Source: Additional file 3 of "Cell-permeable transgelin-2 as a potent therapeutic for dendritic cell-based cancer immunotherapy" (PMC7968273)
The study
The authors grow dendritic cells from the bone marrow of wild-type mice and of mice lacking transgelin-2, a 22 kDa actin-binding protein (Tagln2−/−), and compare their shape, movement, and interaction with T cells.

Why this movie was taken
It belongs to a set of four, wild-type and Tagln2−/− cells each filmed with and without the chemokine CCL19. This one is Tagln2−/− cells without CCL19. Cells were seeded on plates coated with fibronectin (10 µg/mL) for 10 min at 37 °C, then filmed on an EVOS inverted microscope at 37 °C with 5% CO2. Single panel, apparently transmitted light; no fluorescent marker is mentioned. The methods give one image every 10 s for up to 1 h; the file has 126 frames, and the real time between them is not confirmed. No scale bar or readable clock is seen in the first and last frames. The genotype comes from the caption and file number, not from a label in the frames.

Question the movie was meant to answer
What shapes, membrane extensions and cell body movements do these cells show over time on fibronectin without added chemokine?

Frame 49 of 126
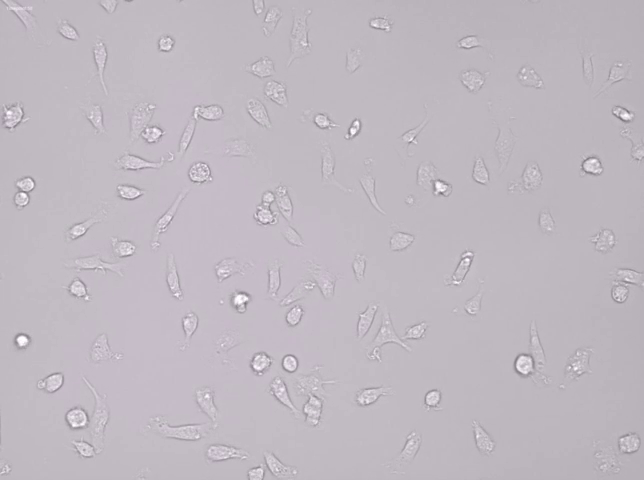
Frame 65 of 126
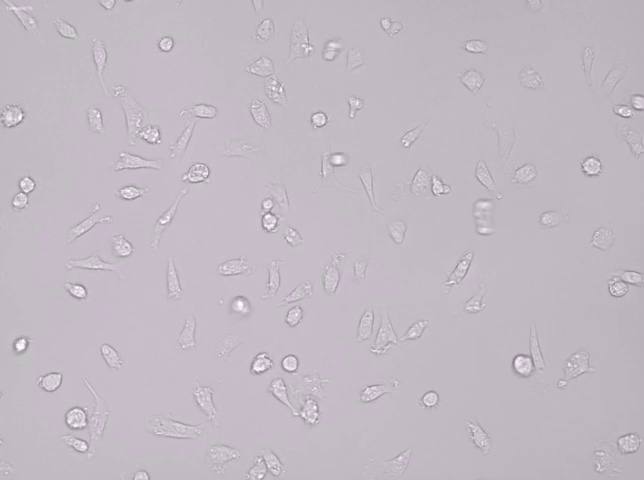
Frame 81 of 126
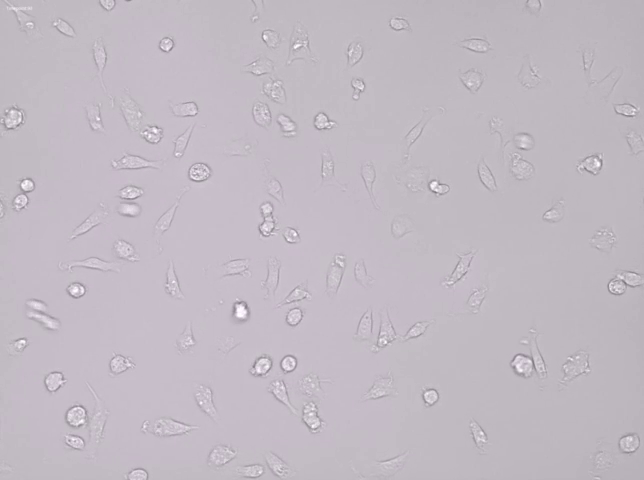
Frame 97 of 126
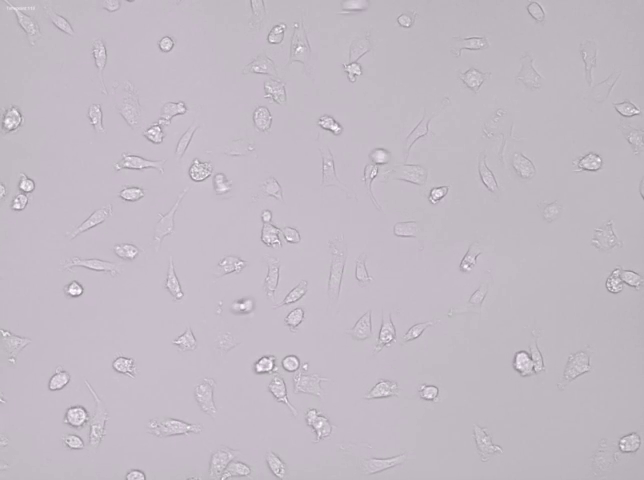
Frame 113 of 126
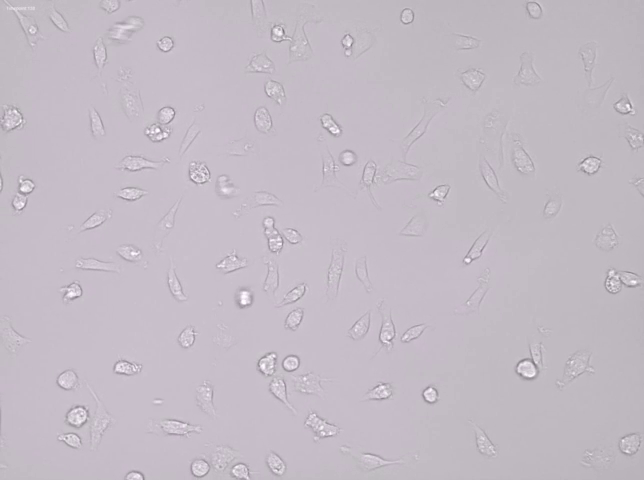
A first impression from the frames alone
A small curled or ring-like structure appears on the substrate while the blebbing cell's body is compact or out of focus. Seen: faint specks beside the cell develop into a curled patch by about frame 83 and a loop at frames 90-93; the loop is gone by frame 97. During this time the neighbouring body contracts and blurs but remains nearby. The notes infer a tether but do not identify one. Inference: the loop could be the ruffling edge of a thin adherent foot that holds the raised body, a shed fragment, or a membrane cup around the small speck that lies there for much of the movie.

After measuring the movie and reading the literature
Brief curled membrane ruffle beside a blebbing cell
In one event, a curl and then a closed loop really do form on the surface beside a rounded, jiggling dendritic cell; they look like the usual short-lived ruffling of a nearly invisible cell sheet, and nothing shows that the loop anchors the rounded cell.

The observation holds for this one event. What the interpretation needs, a test for membrane joining loop and body, cannot be run on single-plane transmitted light, and no link to any cell is resolved.

Beside the bright blebbing cell, a sharp spot appears in frame 78, turns into a branched patch by 82-85, sweeps into an arc at 88-89 and closes into a ring at 90-93. By 95 only a faint dot remains. The field is stable and the structure outlasts several compression refreshes. Using the burned-in counter and the stated 10 s interval, the episode takes about three and a half minutes and the ring less than one (inference).

It behaves like a membrane ruffle: it grows, branches, curls and collapses in place. Four other sites in this movie and one in Additional file 5 were followed, and three of those five curls join or sit on a visible cell process. Hence a ruffle at the tip of a very thin sheet can look like a free object. Similar curls occur in two of three other movies. All examples were picked by eye; the automatic count failed its check.

The tether idea is not supported. The body stayed near the same spot for seventy frames before the patch and remained near there after the ring had gone. Its jitter began at about frame 71, before the patch. Patch and body steps are not positively correlated, but with thirteen steps and a clipped patch outline a slack link is not excluded. The nearby speck was not taken up; it is there in the last frame.

The owner is open. Texture toward the left neighbour was raised before the patch and fell afterwards, but that box includes a compression block, and the signal was lower while the ring existed. The corridor to the transparent cell below was not raised as the patch grew. The gap toward the blebbing cell was brighter in texture than its mirror, though contaminated by halo, and that cell put out ragged feet at 72-79. I lean only slightly to a neighbour.

The source paper does not mention this event, but Fig. 3b marks curled edge membrane of the same kind. The nearest opened paper, PMC11507850, reviews ruffles that close and collapse. Nothing new is established.

A side result: Additional file 2, captioned wild type without chemokine, is labelled in the image as knockout with CCL19. The main movie has no genotype label, so nothing here should be attributed to loss of transgelin-2.

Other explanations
(a) Thin foot of the blebbing cell, about 35%. For: the cell comes into focus and puts out ragged feet toward lower left at 72-79, just before the patch; the patch reaches the body halo at 87-90; texture in the gap on the patch side exceeded the mirror gap in all four frames 82-85 (percentiles 100, 96, 98, 93 against 61, 83, 47, 45). The gap is contaminated by the body halo and patch edge, so it does not prove a link, but it counts for this rival. Against: no strand is visible at 80-86; patch and body steps are not positively correlated (Spearman -0.35 and -0.45, p 0.24 and 0.13, 13 steps). Patch step s.d. 0.9 px against 4.7 (x) and 3.4 (y) for the body, but patch movement is underestimated because it was cut off at x=224.
(b) The loop holds the body, under 10%. The body was within a few px of the same place before (mean 240.8,301.6 in frames 1-70) and after (244.3,305.9 in 96-110) the loop, so the loop is not needed to keep it there. Some unseen attachment of the body remains likely; a slack link to the patch is not excluded.
(c) Shed fragment, about 10%. The faint remnant after 94 could be one; growth, branching and closure over 15 frames argue against passive debris.
(d) Cup around the speck, under 5%. The ring's upper end abuts or overlaps the speck, but the speck stays to frame 126, so no uptake of it is seen. A cup taking up only fluid is untested.
(e) Optical or compression artefact, under 3%.

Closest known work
Nearest opened: PMC11507850, a review of linear and circular ruffles. It says DCs and macrophages carry out macropinocytosis continuously without stimulation, and cites phase-contrast series of ruffles that start locally, expand, contract and collapse. Same: local start, ring, collapse. Differs: those rings are on the dorsal surface and disappear within 5-30 min; here a ring apparently on the substrate, owner unseen, lasts under about 1 min. What is left as new: nothing established beyond one more example.
PMC7968273 (source, passages and figures): Fig. 3b curled edge membrane, other cell, with CCL19.
PMC9581539 (opened): murine DCs, lamellipodia on fibronectin and macropinocytosis measured; no such ring in the passages read.
PMC5883021 (opened): states TAGLN2 is involved in membrane ruffling in macrophages and blocks Arp2/3 branching; other cells.
PMC3211875 (not opened, abstract): mature BMDCs show lamellipodia and ruffles by AFM.
PMC5481797 (not opened, abstract): circular dorsal ruffles as actin fronts.

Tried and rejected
Automatic counting of isolated patches in four movies (26, 54, 14 and 30 transient tracks in main, files 5, 2 and 4). Failed its own check: it missed the target patch at 78-93, and it picked up specks and faint cells; contrast and length differ between movies. Used only to find examples. First corridor test returned nothing; redone with a faster filter. Corridor to the lower flat cell: values at 73-77 are contaminated by the body and at 88-93 possibly by the patch, so not used; its 80-86 values are usable and went against that owner. Left corridor contains a static compression block and is downgraded. Kymograph shows the patch starting away from the body and shifting toward it, but does not identify an owner. Patch-body correlation has 13 steps and a clipped patch, so it is inconclusive.

